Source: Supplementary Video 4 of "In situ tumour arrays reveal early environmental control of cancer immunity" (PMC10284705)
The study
The authors seed fluorescent tumour cells into laser-made pores in mouse ear skin, follow many small tumours over time, and study how T cells enter and act on them. They use a calcium sensor in the tumour cells to read out T cell attack.

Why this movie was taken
It is part of the in vitro testing of that readout. Mouse KPP pancreatic cancer cells expressing human HER2 and cytosolic GCaMP6 (green, brighter when calcium rises) were grown for 5 days in 3D collagen as organoids. Mouse T cells (magenta; OT-I cells with a far-red dye according to the methods) were given 2 h to infiltrate. A bispecific antibody binding HER2 and the T cell protein CD3 was added at the time of imaging; a companion movie has none. Propidium iodide (red) enters cells whose membrane is compromised. Single panel, live spinning-disk confocal imaging; 99 frames, about 3 min apart from the printed clock, about 4 h 54 min in total. Scale bar 50 µm.

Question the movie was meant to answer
When T cells are directed to the tumour cells by the antibody, what happens to calcium signal and propidium iodide uptake in the organoid, where and when?

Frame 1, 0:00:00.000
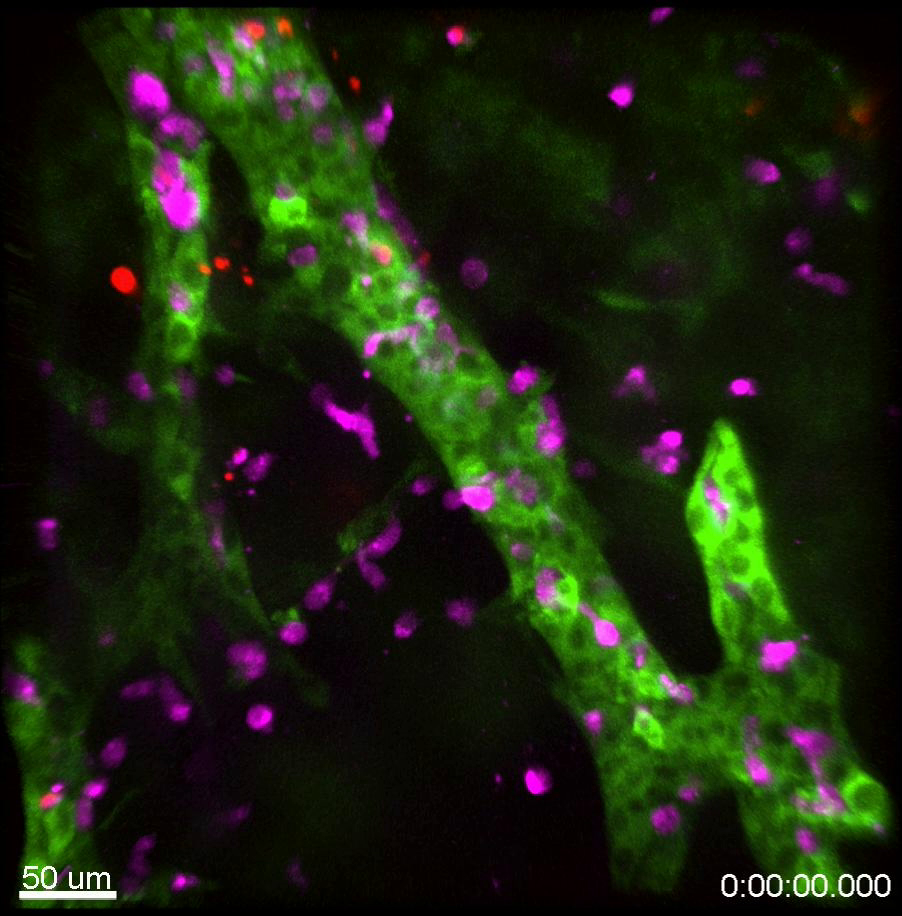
The tumour cells have built branching, multicellular cords in the collagen, and T cells have already reached them. Many T cells overlie or sit among the tumour cells, while others remain in the matrix, some rounded and some elongated as crawling lymphocytes typically are. Cytosolic GCaMP6 leaves the nuclei as dark holes, so individual tumour cells can be read.

OT-I T cells normally recognise an ovalbumin peptide, which these tumour cells are not described as carrying. The bispecific antibody bypasses that need by bridging HER2 to CD3. From other work, such engagement triggers release of perforin and granzymes. Perforin pores admit calcium, which can activate membrane repair, whereas propidium iodide staining of nucleic acid indicates that the membrane barrier has failed. The two signals may therefore separate an attack from its lethal outcome.

At antibody addition, most of the organoid is near a modest GCaMP baseline. A few single cells are brighter, one with a T cell beside it, but a single frame cannot distinguish a hit from spontaneous calcium activity. The brighter tapered branch tip could reflect higher calcium, more sensor or its depth in the gel. Propidium iodide marks only scattered bodies in the matrix and a few spots within the cords, probably death or debris predating the antibody.

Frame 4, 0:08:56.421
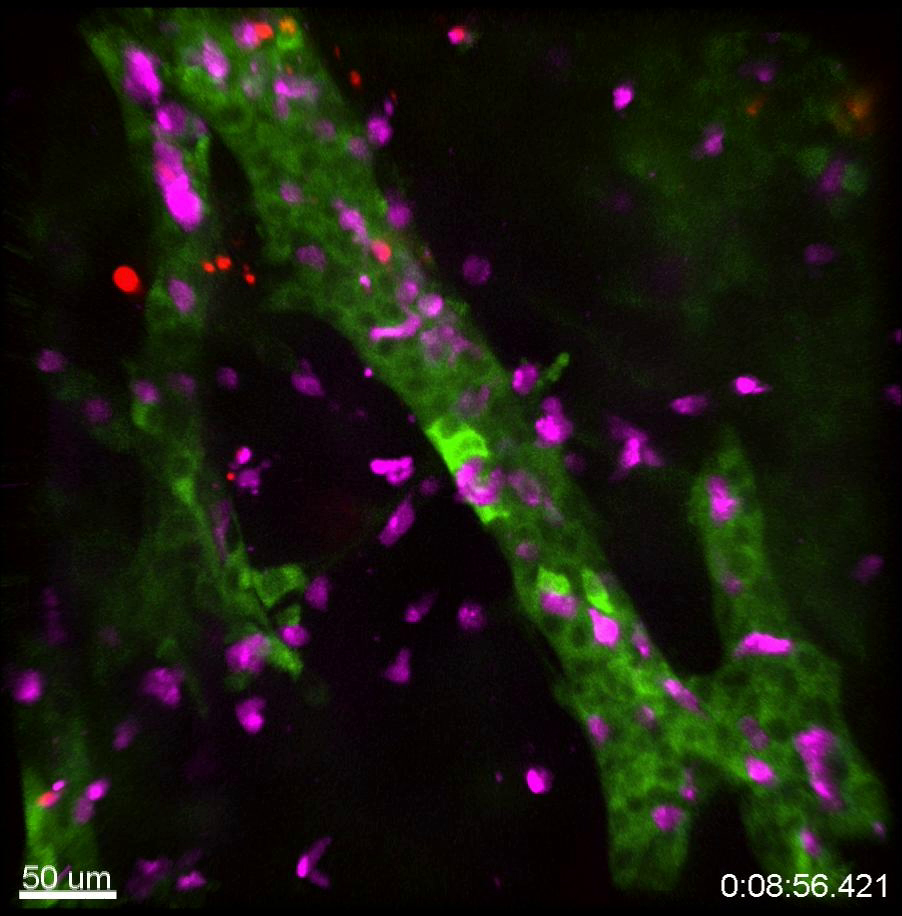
Tumour-cell calcium is already changing on a scale of minutes, in groups as well as in single cells. The tapered branch tip lost its high GCaMP signal within 3 min and stayed dim, so its earlier brightness was mostly a calcium rise rather than extra sensor or depth. As it faded, a multicellular patch of the main cord rose, then largely subsided by 6 min. Such group transients could spread through gap junctions or released ATP, and need not mean that every cell was hit.

By 9 min, the strongest signals are more local: a few cells around a T cell at the cord's edge, and two cells beside T cells farther along. These T cells have barely moved, while several in the matrix have shifted or changed shape. That pattern fits antibody-stabilised contacts and perforin-driven calcium entry, but spontaneous activity remains possible. No responding cell has clearly taken up propidium iodide, so their membranes still exclude it.

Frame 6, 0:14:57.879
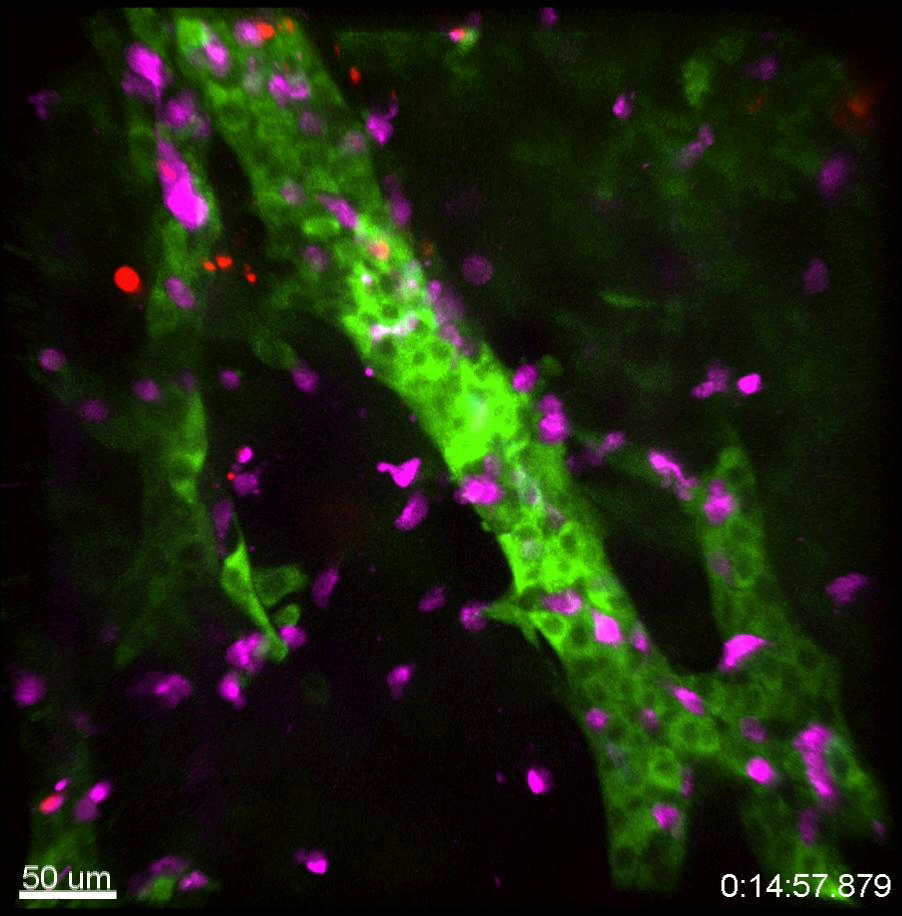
Calcium signalling in the tumour cells has shifted from local responses to a large shared rise. The cells around the T cell at the cord's edge largely dimmed by 12 min, although that T cell stayed put, so their first rise was reversible. Meanwhile a separate patch of organoid across the matrix brightened as a group and faded by 15 min. Now dozens of neighbouring cells along more than 200 µm of the main cord have high GCaMP signal, most intense just beside that same T cell, while the side branch stays near baseline.

A rise this broad within one 3 min interval suggests cell-to-cell spread, probably through gap junctions or released ATP, rather than simultaneous perforin hits. A T cell hit could have started it, but the sampling hides its origin, and spontaneous waves remain possible. Most nuclei still read as dark holes and no new propidium iodide-positive tumour cell is evident, so these cells are signalling with their membrane barrier apparently intact.

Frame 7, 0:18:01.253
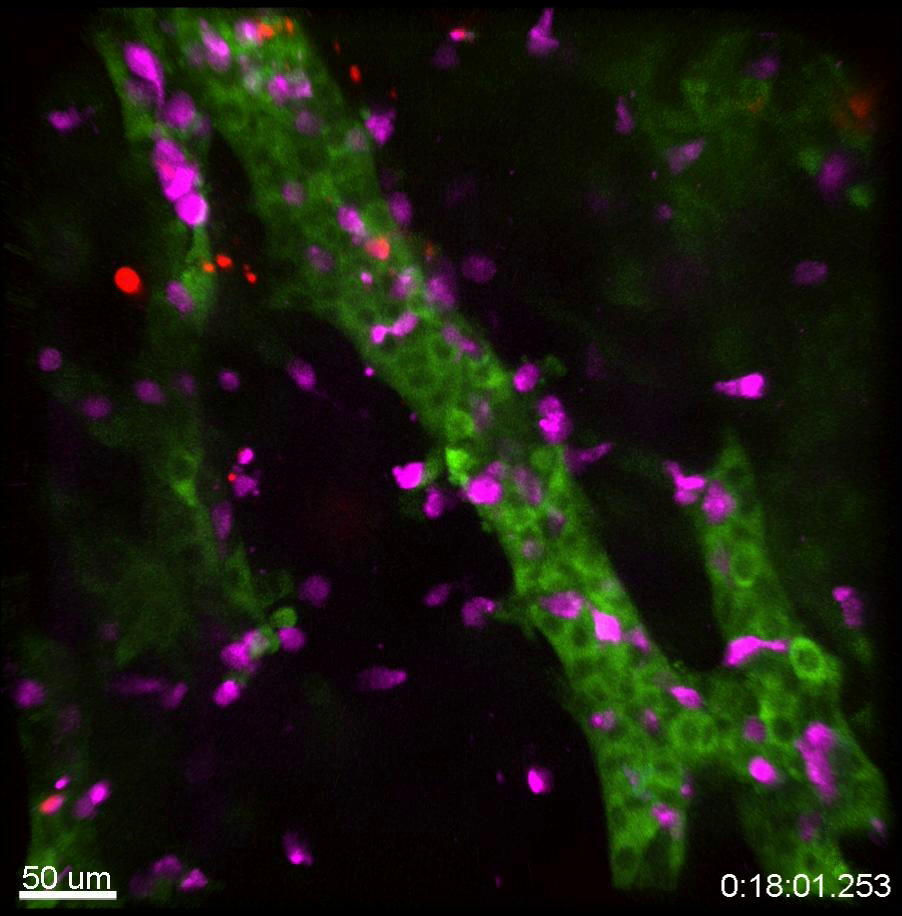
The tumour cells have cleared the shared calcium rise within one 3 min interval: GCaMP signal along the main cord is back near baseline, its nuclei still dark and no new propidium iodide-positive cell evident. That reversal argues against lasting membrane damage in most of them and favours a relayed signal, with calcium pumped back out or into the ER.

What remains is local. A small, irregular tumour cell against the persistent T cell at the cord's edge stays bright, and faint GCaMP-containing material now projects from there into the matrix, where two T cells have drawn closer. This could be blebbing of an injured cell, which often follows perforin attack, but it could also be a cell edge coming into focus. At the side-branch base, one cell has brightened just as a neighbouring T cell stretched a process toward it, a better candidate for a contact-driven hit. At the tapered branch tip, GCaMP stays near baseline and the outline is intact, while a second T cell has moved in beside the one already there.

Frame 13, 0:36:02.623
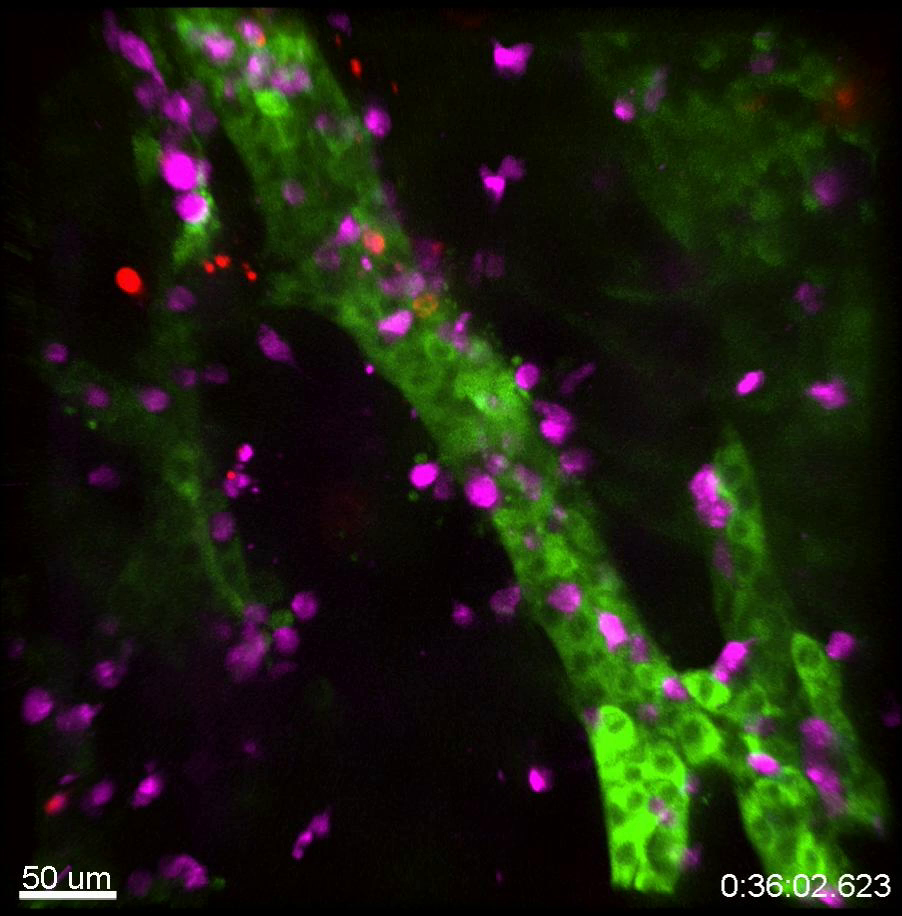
The tumour cells keep firing calcium transients that come and go in different parts of the organoid. At 24 min the branch junction rose as a group, and a lone elongated cell in the matrix brightened against a T cell; both were dim by 27 min. A single cell wedged between two T cells on the main cord then flashed for one frame, a good candidate for a contact-driven hit. In other tumour cells, perforin-dependent calcium events last a median of 30 s and about 90% are survived (PMC8410835), so many hits could fall between frames. Cells of the thin strand followed at 30 to 33 min, and an upper cord patch at 33 min. Now the main cord's lower limb and parts of the junction are high. Most responders have recovered with dark nuclei and no propidium iodide. Relayed signalling or repairable sublethal hits would both fit.

Damage may be starting locally. The small bright cell beside the persistent T cell is gone, leaving GCaMP-containing fragments but no obvious propidium iodide, so it may have broken up or left focus. Higher in the cord, among clustered T cells, one cell took up faint dye at 27 min and now shows it as a clear ring, probably the first new membrane failure.

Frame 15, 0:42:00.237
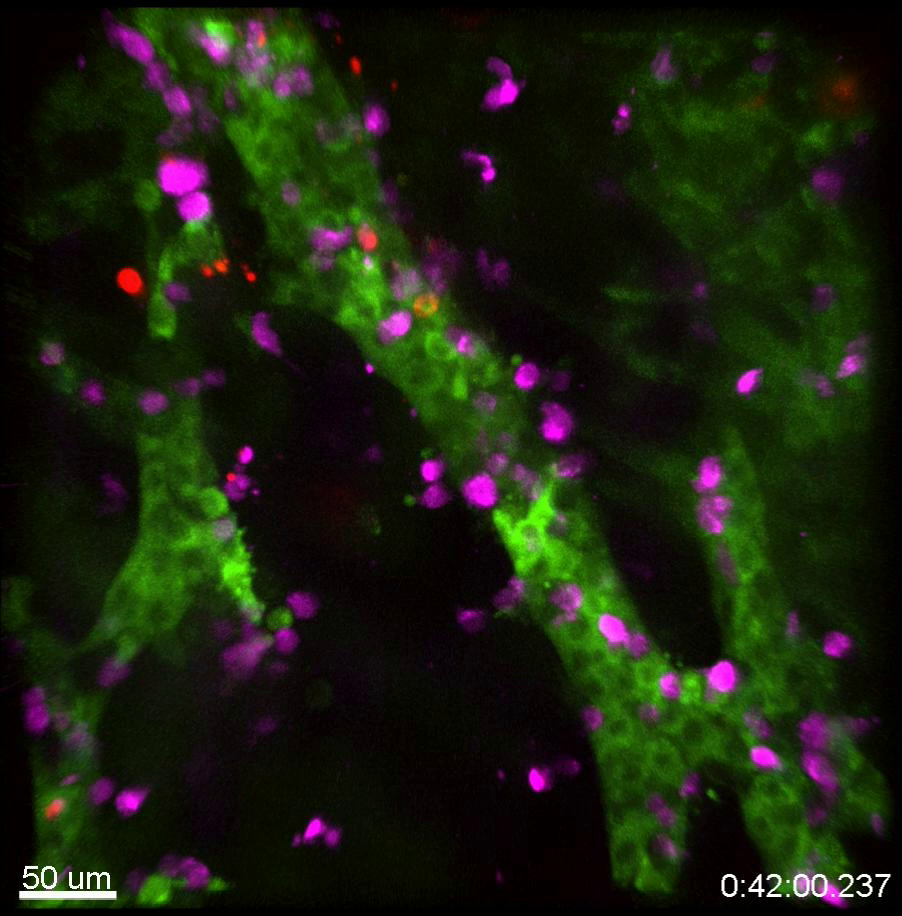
The tumour cells now show a sequence that suggests a T cell hit setting off a relayed calcium response. As the lower main cord and junction fell back toward baseline by 39 min, one slender cell at the end of the dim left-hand strand, touching a T cell cluster, flared again alone. By 42 min it is still high, with a ragged, knobbly outline suggestive of blebbing, and the surrounding sheet of tumour cells has risen too. Gap junctions or released ATP could carry that spread, although more distant left-hand patches also rose and may be firing independently. On the main cord, a separate small group just below the T cells at its edge has also fired.

At the junction, the bright cell between two T cells has shrunk to a small remnant with GCaMP-containing specks nearby, probably injury, though a T cell may partly cover it. Neither cell shows propidium iodide, while the double-positive cell higher in the cord has a brighter ring of dye.

The lower-left strand, dim since about 20 min, has brightened again around its propidium iodide-positive body, which therefore lies in tumour tissue that still signals.

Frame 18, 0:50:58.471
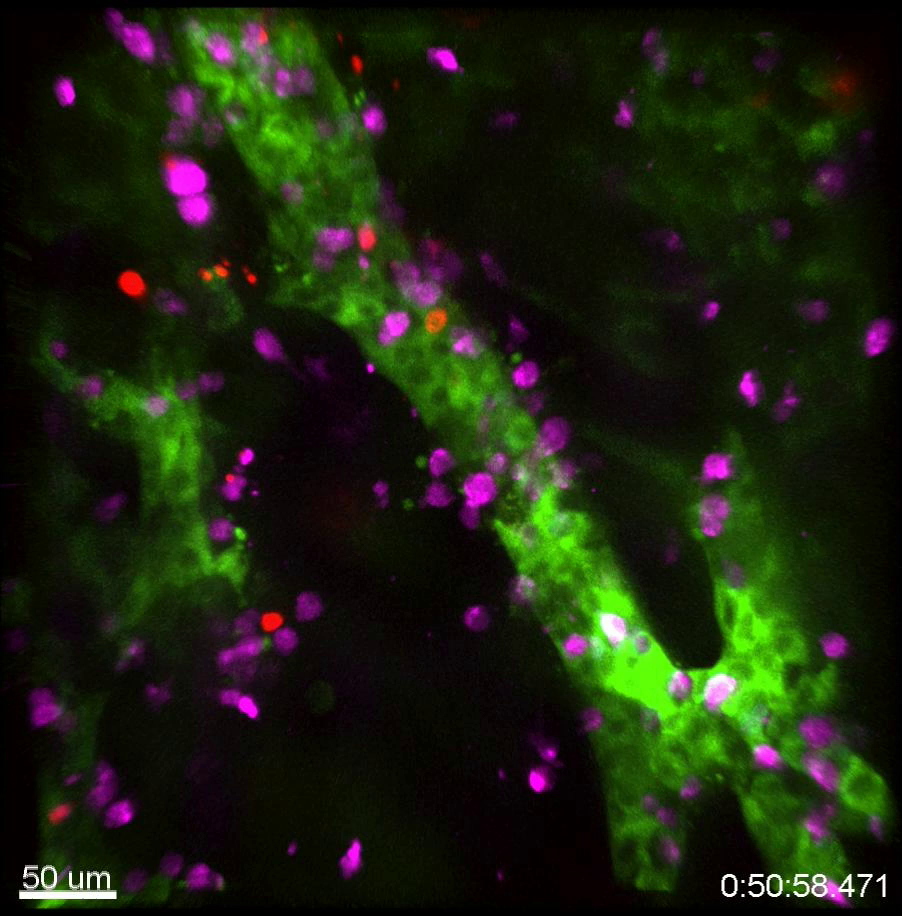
The T cell cluster at the left-hand strand has now produced the clearest lethal event so far. A small rounded body containing GCaMP, wedged among those T cells at 42 min, was replaced by a compact propidium iodide-positive body at 45 min, which persists. The sensor was lost as the dye entered, as expected if a failed membrane leaks cytosolic protein; this was probably a rounded tumour cell killed at contact. The slender flaring cell beside it has dimmed to a lumpy, shrunken edge without the dye. Higher in the main cord, the double-positive cell's ring of signal has filled in, consistent with further dye entry.

Elsewhere, rises in the upper cord and lower right branch at 45 min subsided by 48 min. Cells around the junction's T cells then surged within one interval, some so strongly that their nuclei no longer read dark, though display saturation could hide them. The cord's lower limb responds far less, so spread is limited. None of the surging cells shows propidium iodide.

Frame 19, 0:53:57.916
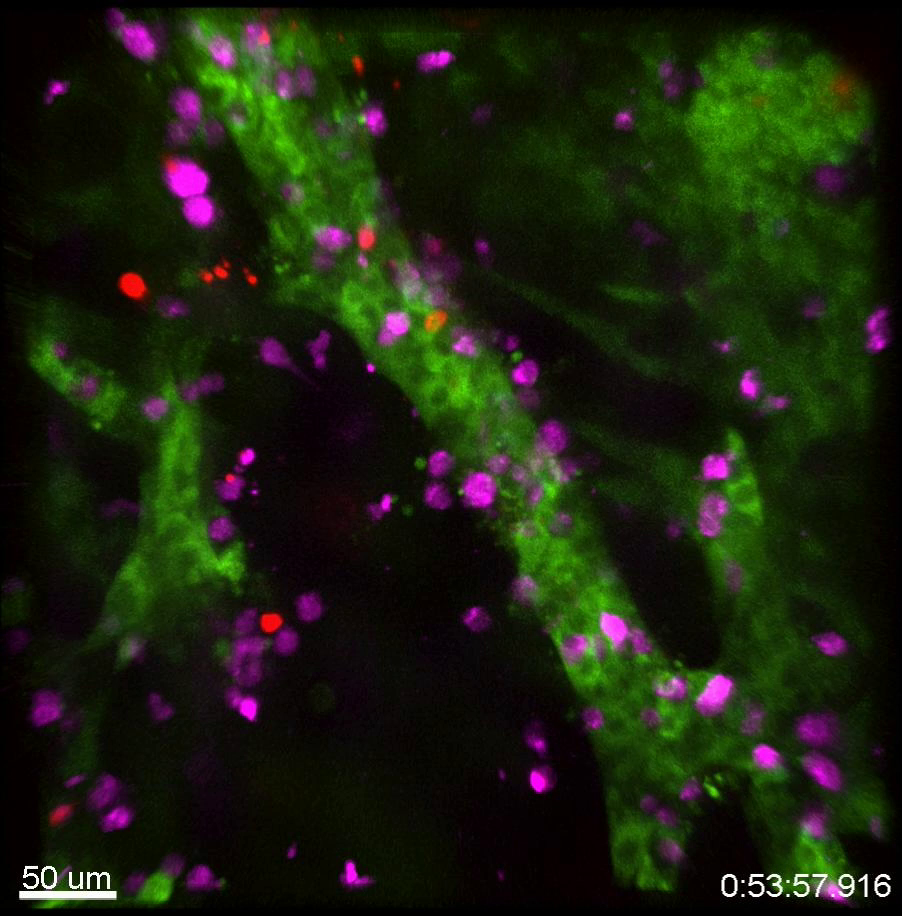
The tumour cells around the junction have cleared their intense calcium surge within one interval. GCaMP there is back near baseline, several nuclei read dark again, and no new propidium iodide-positive cell appears, although the T cells remain in place. Even a response that strong was therefore mostly reversible, which fits relayed signalling or repaired sublethal hits better than membrane failure across the group.

Activity has moved elsewhere. The separate patch across the matrix has risen as a group again, with few T cells visible around it in this plane. It may be firing on its own or driven from tissue out of focus. More locally, a few cells near the side-branch tip have brightened next to two stationary T cells, a plausible contact-driven response.

In the crotch below the junction, specks that were faint have become bright, irregular GCaMP-containing fragments near a T cell. These are probably blebs or pieces of an injured cell with high calcium, but they carry no propidium iodide. The earlier dye-positive bodies persist.

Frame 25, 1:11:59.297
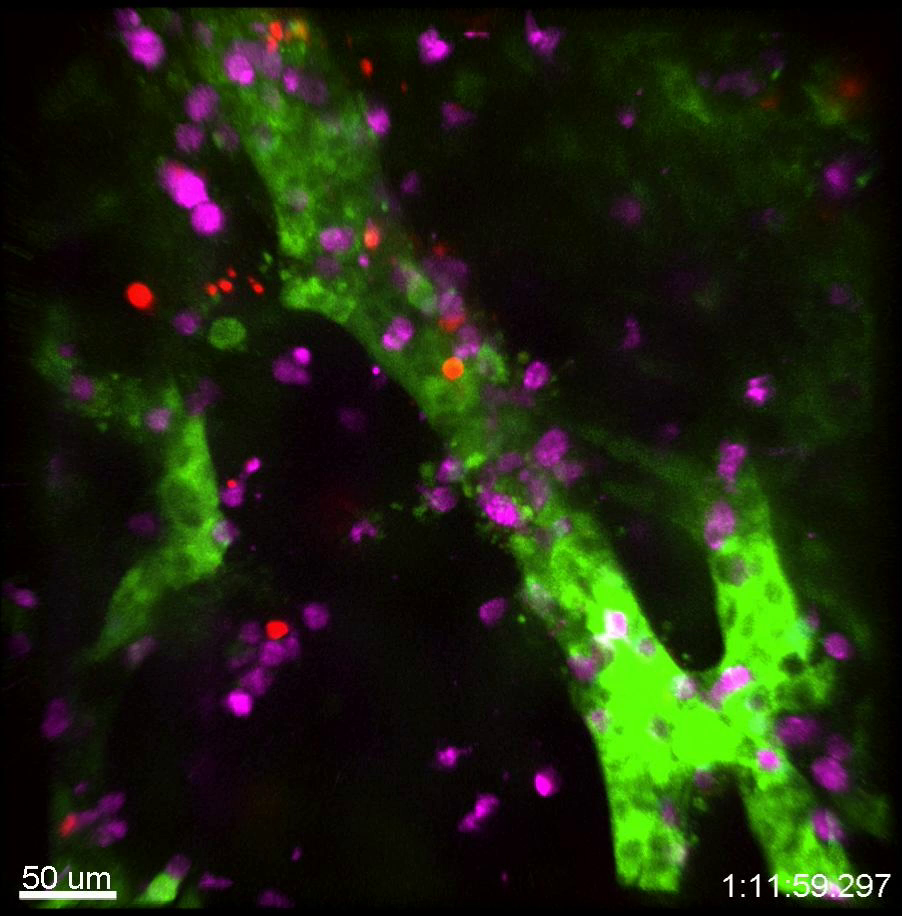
The tumour cells around the junction have produced their strongest shared calcium rise yet, while the T cell-rich cord above it is deteriorating. A weaker lower-cord surge at 57 min, strongest beside a stationary T cell, cleared by 60 min; activity then moved to the left-hand strand and the upper cord. At 69 min the left-hand strand and the cord above its dye-positive cells were still high, whereas around the junction only small bright spots stood out: one beside that T cell and a few side-branch cells touching another. By 72 min the junction and side branch were both flooded with calcium. These contacts could have triggered the relay, but the sampling hides its origin. Branch nuclei still read dark and no responder shows propidium iodide.

Lethal damage lies elsewhere: at 63 min a compact propidium iodide-positive body appeared about 25 µm below the earlier double-positive cell, and it persists. Between it and the junction, GCaMP has become thin and broken among clustered T cells, with fragments at the margin, probably from injured cells. The surge fades out there, perhaps because damaged cells relay poorly.

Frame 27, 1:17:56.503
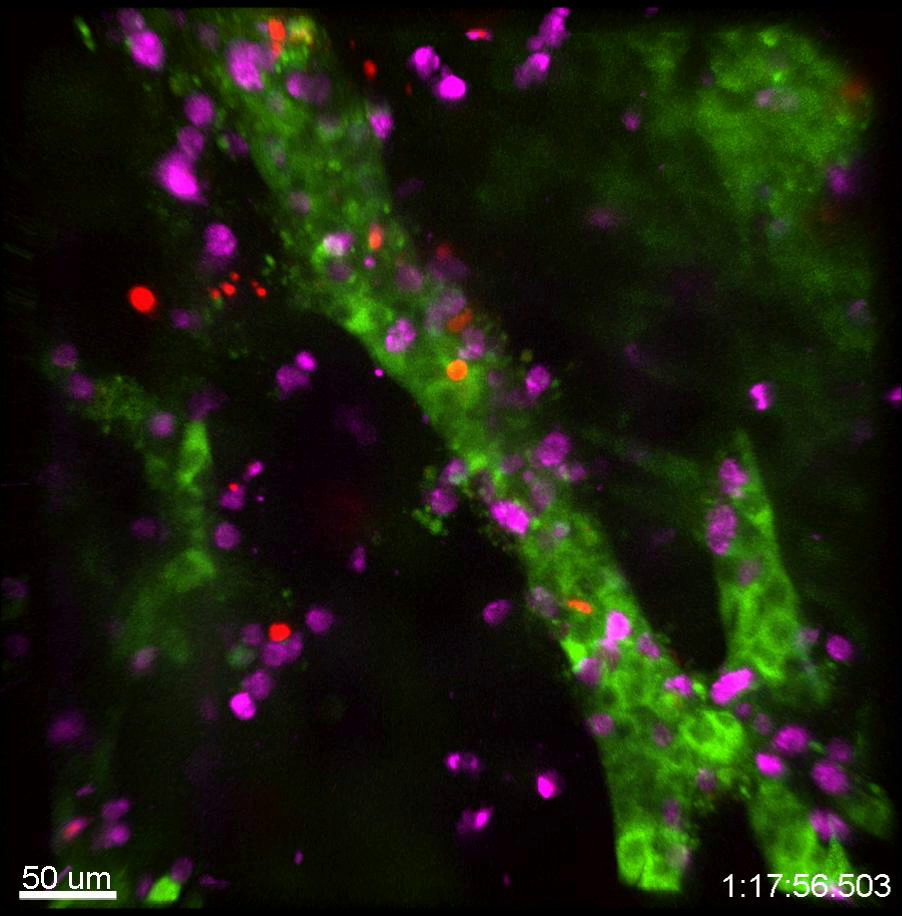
A tumour cell within the surging cord has now probably lost its membrane barrier. At 72 min, its patch of cord just above the junction was part of the calcium flood. By 75 min local GCaMP had fallen and a propidium iodide speck had appeared between flanking T cells. By 78 min that speck was a bright, elongated body about 13 µm long, consistent with dye filling a nucleus. A T cell hit may have killed this cell and triggered the wider relay, but the 3 min sampling cannot show which came first.

Its neighbours mostly recovered without taking up dye: much of the junction dimmed by 75 min and the side branch by 78 min, leaving scattered bright cells. The separate patch across the matrix then fired again at 78 min.

The left-hand strand has narrowed to a few bright cells and a faint sheet, and the rounded GCaMP-positive cell above it vanished by 75 min. Neither shows new propidium iodide, so dimming, retraction or focus loss remain possible.

